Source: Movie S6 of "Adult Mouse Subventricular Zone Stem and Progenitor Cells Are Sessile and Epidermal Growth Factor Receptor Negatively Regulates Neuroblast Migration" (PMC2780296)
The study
The authors use two-photon time-lapse imaging of acute brain slices from 1–2-month-old GFP transgenic mice to examine the motility of different cell types in the adult subventricular zone and rostral migratory stream (RMS), and the possible role of the epidermal growth factor receptor (EGFr) in it.

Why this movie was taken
It is from the drug experiment. A 300 µm sagittal slice from a Gad65-GFP mouse, in which GFP (shown in grey) labels neuroblasts, was imaged in the RMS for 2 h before treatment, then for 3 h with 10 ng/ml TGF-α, an EGFr-selective agonist, perfused in oxygenated aCSF. Stacks of 51 optical sections, 1 µm apart, were taken every 3 min. The movie shows the first hour of pre-treatment, then the last hour of treatment; the red clock (h:min:s) resets between them. Only one quarter of the imaged field is shown. Scale bar 50 µm; its drawn length differs between the first and last frames, so the magnification appears to differ.

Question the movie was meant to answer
Does acute TGF-α exposure affect the motility of GFP-labelled neuroblasts in the RMS, compared with the same slice before treatment?

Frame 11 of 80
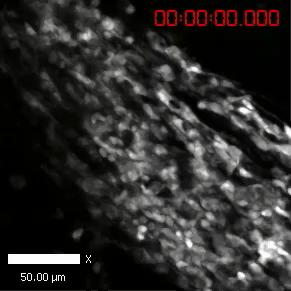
The stream is a densely packed migratory route, here at the start of its untreated hour. Its GFP-labelled neuroblasts carry Gad65 promoter activity, in keeping with their fate as mostly GABAergic interneurons of the olfactory bulb. From other work, neuroblasts born in the subventricular zone travel to the bulb by sliding along one another in chains: each extends a leading process, then actomyosin contraction and microtubule motors pull the nucleus forward in jumps. Astrocytes ensheath the chains and blood vessels often guide them; neither is labelled, so the dark lanes between strands probably hold glia, vessels or GFP-negative progenitors.

The neuroblasts form a broad band with sharp borders against nearly unlabelled tissue. Along one flank, elongated somata line up end to end in strands parallel to the stream, as expected of chains. In the core, many look rounder and crowded, perhaps pausing, turning or seen end-on. A few labelled cells lie outside the band.

EGFr is best known on transit-amplifying progenitors, but some neuroblasts reportedly carry it too. TGF-α will test whether activating it changes their motility, directly or through neighbouring cells. A single frame shows alignment but not speed or direction, so this hour must supply the baseline.

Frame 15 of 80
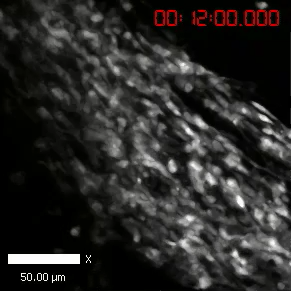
The neuroblasts are already highly motile before any TGF-α arrives, and within 12 minutes they reshuffle the interior of the stream while its overall shape holds. The main dark lane stays open and the sparse cells outside the band barely shift, so slice drift alone cannot explain the change. In the core, somata exchange neighbours from one 3-minute step to the next. A compact bright group downstream of the lane's flank persists for about 6 minutes, then is replaced by separate cells, either because its members moved apart or because they left the imaged depth.

In other RMS studies neuroblasts move at tens of micrometres per hour, enough to pass a soma length or two in this time, probably by repeated nuclear jumps along neighbouring cells. A thin labelled process now runs beside the dark lane, plausibly a leading process. My earlier suggestion that rounded core cells are pausing looks less likely for the core as a whole. Crowding makes individual identities, and so net direction, uncertain.

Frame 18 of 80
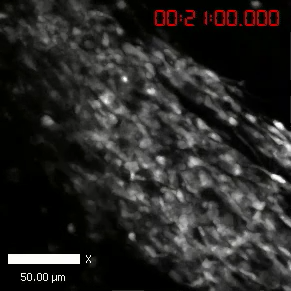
Still untreated, the stream keeps moving, and one neuroblast at the edge of the dark lane now shows a soma following a process. Its thin process already lay along the lane at 12 min. The bright soma then appears at the border of view, takes a teardrop shape tapering into the process at 18 min, and by 21 min is elongated and farther along in the process's direction. That order supports reading it as a leading process, with the nucleus probably pulled in behind by dynein and pushed by actomyosin. The sparse outlying cells shift a few micrometres the same way, so slice drift accounts for part of the advance.

In the core, somata keep changing neighbours and a dark gap widens between them, either because cells part or because they leave the imaged depth. If the field shares the orientation of the schematic on the opening title card, this cell advances away from the bulb, toward the subventricular zone. In other RMS slices only about 70% of control neuroblasts showed net movement toward the bulb over 3 h (PMC4324876), so a cell travelling the other way is not unusual.

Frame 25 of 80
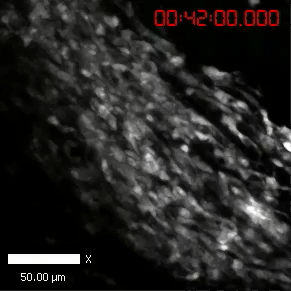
The lane-edge neuroblast keeps migrating without added agonist: from 21 to 30 min its soma advances about 11 µm along its leading process. The outlying cell beside the opposite border shifts about 3 µm along the same direction, so slice drift explains roughly a quarter and the cell's own speed is nearer 50-60 µm/h, close to the roughly 60 µm/h of moving neuroblasts in other slices (PMC4324876). By 36-39 min an elongated soma farther along the same path is probably this cell, but crowding makes the match uncertain.

In the core, the dark gap narrows and is largely filled with somata after 27 min while another opens nearer the lane. A fixed vessel would not behave this way, so such gaps are probably transient spaces between moving cells, or unlabelled cells, though depth changes remain possible: the outlying cell itself fades as the hour goes on. A bright cluster present by 36 min persists to 42 min, suggesting crowding or overlap rather than proven arrest.

The flank strand also loosens, exposing tapered neuroblasts. One tapers opposite to the advancing cell's direction, which permits two-way traffic, but the taper could equally be a trailing process.

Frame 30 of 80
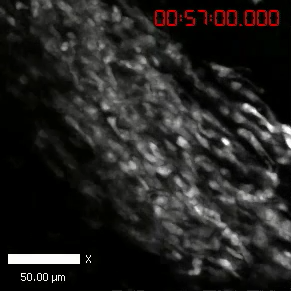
Near the end of the untreated hour, neuroblasts in the loosened flank strand migrate in bursts while close neighbours stay put. One spindle-shaped soma advances roughly 10 µm along its taper from 42 to 48 min, then holds almost still until 57 min with a thin process stretched ahead. This move-and-pause pattern fits nuclear jumping along an extended leading process, although matching the cell between 3-minute steps carries some risk. If this is the tapered cell whose polarity I left open, its taper is probably a leading process, strengthening the case for two-way traffic.

A few somata away, an irregular cell bearing processes barely shifts throughout, so slice drift cannot explain the advance. It may be a resting neuroblast, or one exploring before it turns.

The bright core cluster breaks into separate cells by 48 min, supporting temporary crowding over arrest. The baseline thus mixes moving and stationary cells, so TGF-α could alter speed, pause length or the fraction moving.

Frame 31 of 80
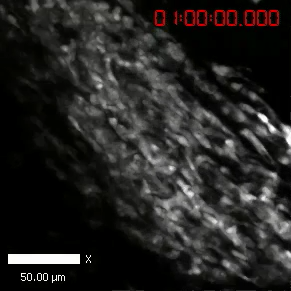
At the close of the hour, still without TGF-α, a brightly labelled neuroblast at the outer flank appears to make a nuclear jump. At 57 min its soma sits behind a thick process joined to a second bright swelling. By 60 min a compact soma lies about 13 µm farther along that path, pressed against the swelling, and a dimmer cell occupies the place it left. The outlying cell at the flank hardly moves, so drift is not the cause, though brightness passing between overlapping cells could mimic part of the jump.

The neighbouring spindle-shaped neuroblast, paused until now, keeps its rear nearly fixed while its body fills out into the leading process. This may be cytoplasm or the nucleus advancing before the rear contracts.

A row of core somata splits into two groups as a dark space widens beside it. Because baseline steps can be this fast but brief, any TGF-α effect must be judged across many cells.

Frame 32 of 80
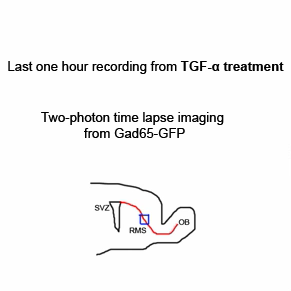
No cell behaviour is visible at this step: the movie cuts from the untreated stream to a title card for the last hour of TGF-α. The schematic, the same as on the opening card, places the field in the descending RMS, between subventricular zone and bulb. If the movie shares its orientation, the paused spindle-shaped neuroblast points its leading process bulbward, and the oppositely directed lane-edge cell was probably heading back toward the subventricular zone.

About three hours go unseen, the second baseline hour and the first two of treatment. At the 50-60 µm/h estimated earlier, a steadily moving cell could cross most of the ~200 µm field, so individuals cannot be matched. In other cells, EGFr signals within minutes through ERK and PLCγ, while transcription changes over hours. The coming hour therefore tests a sustained response, possibly indirect, and slice ageing could also slow cells.

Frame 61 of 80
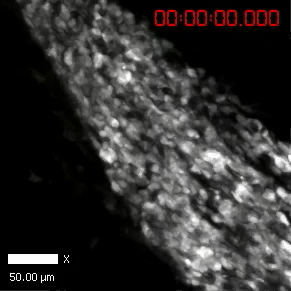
After at least two hours in TGF-α, the stream is still a dense, cohesive band of Gad65-GFP neuroblasts with a sharp border. Sustained EGFr activation has therefore neither dispersed the migratory route nor visibly depleted its labelled cells. Toward the bulb, taking the schematic's orientation, dark lanes still separate strands running along the stream, so chain-like alignment persists. A few thin processes also remain, in the core and along the outer border.

Most somata look compact and rounded, and several bright patches are wider than one cell, probably overlapping or clustered neuroblasts. Rounding could mean that cells have retracted their processes and paused, perhaps through altered adhesion or cytoskeletal signalling downstream of EGFr, although crowded core cells already looked round before treatment. The shorter scale bar implies a wider field, yet somata fill as much of the picture as before, so either cells are about 1.4 times wider or the bar is off, and distances in this hour may be overstated by that factor.

This opening frame cannot show speed. The test is whether neighbours now keep their positions across 3-minute steps, where untreated cells exchanged them.

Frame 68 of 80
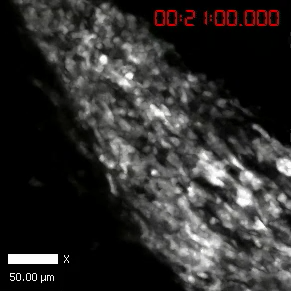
After more than two hours of TGF-α the stream still moves, but its cells now hold their places far more than before treatment. Allowing for slice drift, about 73% of soma-sized patches stay recognisable after 9 minutes, against 41-54% in the untreated hour and about 10% by chance. More neuroblasts are therefore probably pausing, or pausing longer. Moving cells remain: in the core, a bright spindle-shaped cell appears at 6 min and is gone from that spot by 12 min, either migrating or leaving the imaged depth.

Slender tapered cells emerge in the bulbward strands from 12 min and along the flank by 21 min, so some neuroblasts still polarise, though the stream as a whole looks less elongated and aligned than before. Two bright bulbward clusters remain recognisable for 21 min, one reshaping as members shift, and they move only with the roughly 5 µm drift of the outlying cell.

In other slices, blocking cannabinoid or FGF receptors lengthened neuroblast pauses while moving cells kept their speed (PMC4324876). EGFr activation could act similarly, but slice ageing could also reduce turnover, and baseline focus drift may have exaggerated the contrast.

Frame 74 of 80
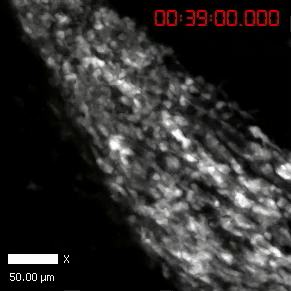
Most of the TGF-α-treated stream keeps its arrangement through this interval, with a minority of neuroblasts moving in bursts. About 77% of soma-sized patches are still recognisable after 9 minutes, so the low turnover is sustained rather than a passing lull, while the motility machinery is clearly not abolished.

In the core, a bright soma barely advances from 24 to 30 min, when a thin process points bulbward from it. By 39 min a spindle-shaped soma lies along that line, roughly 20 µm on by the scale bar. If it is the same cell, the process led and the nucleus followed, as in baseline jumps. The sparse outlying cell shifts only a few micrometres over 18 min, and in a different direction.

Of the two persistent bulbward clusters, one loosens into separate somata from about 27 min, while the other shrinks to a compact bright core by 39 min. A large bright cell near the outer flank holds its place, moving little more than drift.

Fast steps by single cells alongside many stationary neighbours suggest that fewer cells move, or that pauses lengthen, more than that speed falls. The movie alone cannot say whether EGFr activation or slice ageing is the cause.

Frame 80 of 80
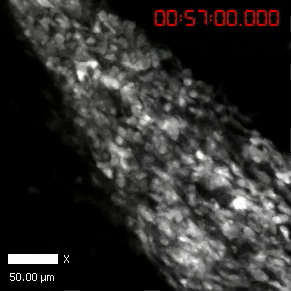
At the end of the third hour of TGF-α, most neuroblasts hold position while a few still travel fast. About 78% of soma-sized patches stay recognisable over 9 minutes, as in the preceding steps, so turnover has neither recovered nor stopped.

In the core, a bright soma at the bulbward end of a strand stays put from 42 to 45 min, then advances to about 23 µm from its start by 57 min and parts from the cells behind it. Drift accounts for about 3 µm. That is about 80 µm/h by the scale bar, within the range of the baseline examples. The spindle-shaped neuroblast followed earlier advances about 25 µm by 48 min, then stops and becomes compact, again move-and-pause.

Beside a persistent dark gap, the compact bright body left from a bulbward cluster only drifts with the tissue. It may be a resting neuroblast, tightly overlapping cells or an unhealthy cell.

Sustained EGFr activation is therefore compatible with movement by individual cells but coincides with much lower turnover of the stream. A smaller moving fraction or longer pauses would explain both, though slice ageing could contribute.

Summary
The RMS carries Gad65-GFP neuroblasts in dense chains toward the olfactory bulb. From other work, a leading process extends, the nucleus follows in jumps, and neighbouring neuroblasts serve as substrate within glial sheaths, which are unlabelled here. In the untreated hour, core neuroblasts exchanged neighbours between 3-minute steps while the stream stayed cohesive. A lane-edge cell advanced about 11 µm from 21 to 30 min, about a quarter of it drift. A flank cell moved roughly 10 µm from 42 to 48 min, then paused until 57 min. Another apparently jumped 10-13 µm by 60 min, while nearby cells stayed put.

In the last hour of TGF-α, the stream kept its borders and strands, but its cells rearranged much less. After 9 minutes, 73-78% of soma-sized patches were still recognisable in place, against 41-54% before treatment. A minority still moved in bursts: one core soma probably advanced 20 µm from 30 to 39 min and about 25 µm more by 48 min, and another about 23 µm from 42 to 57 min.

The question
Neuroblast motility was clearly lower in the TGF-α hour, but the movie alone does not prove that TGF-α caused it. The pattern of cells correlated with itself after 9 minutes at about 0.72 (frames 61-80) against 0.43 (frames 11-31), after correcting for drift. It stayed steady within the untreated hour and was already high when the treated hour began. Shrinking the untreated images to match the scale bars still gives only 0.50, so magnification does not explain it. Moving cells kept rates overlapping the baseline, so a smaller moving fraction or longer pauses fit better than uniform slowing. This is the pattern seen when other receptors were blocked in RMS slices (PMC4324876). An inhibitory role for EGFr would also fit a brain-injury study in which its inhibitor afatinib increased neuroblasts in the bulb and lesion (PMC10687845).

Three cautions remain. Slice ageing is real: in a Mash1-GFP slice from the same study, with no drug described, the 9-minute correlation in the core rose from 0.58 to 0.76 over 3.5 hours. That is a smaller rise, but in another mouse line and region. Focus drift may have inflated baseline turnover. The drawn scale bar shortens although somata fill as much of the picture, so treated distances may be overstated up to 1.4-fold. A vehicle-treated Gad65-GFP slice of the same age, and washout, would settle the cause.

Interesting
First, some neuroblasts appear to travel against the bulbward direction (frames 15-25, versus the flank cell in 25-31). Only about 70% of control cells moved net bulbward in other slices (PMC4324876), so this may be ordinary exploration or weak guidance in a slice. I am fairly sure of opposed movement; its orientation rests on the title-card schematic. Sparse labelling with three-dimensional tracking, with and without Slit signalling, would test it.

Second, elongated, aligned cells favour the flank strands, while core cells look rounder (frames 11, 31), and both regions look less elongated in TGF-α (61-80). Glial or vascular contact at the edge may promote polarity, and pausing cells may round up, or core cells may be seen end-on. I am fairly sure of the pattern, unsure of the cause. Three-dimensional reconstruction with GFAP and vessel labels would separate these.

Third, a compact bright body remains beside a dark gap while neighbours rearrange (frames 74-80), at the site of a cluster already present in frame 61. It could be a resting neuroblast, overlapping cells or a dying cell. I am confident that it persists, not of its identity. A live death marker, then staining for doublecortin, cleaved caspase-3 and EGFr, would identify it.

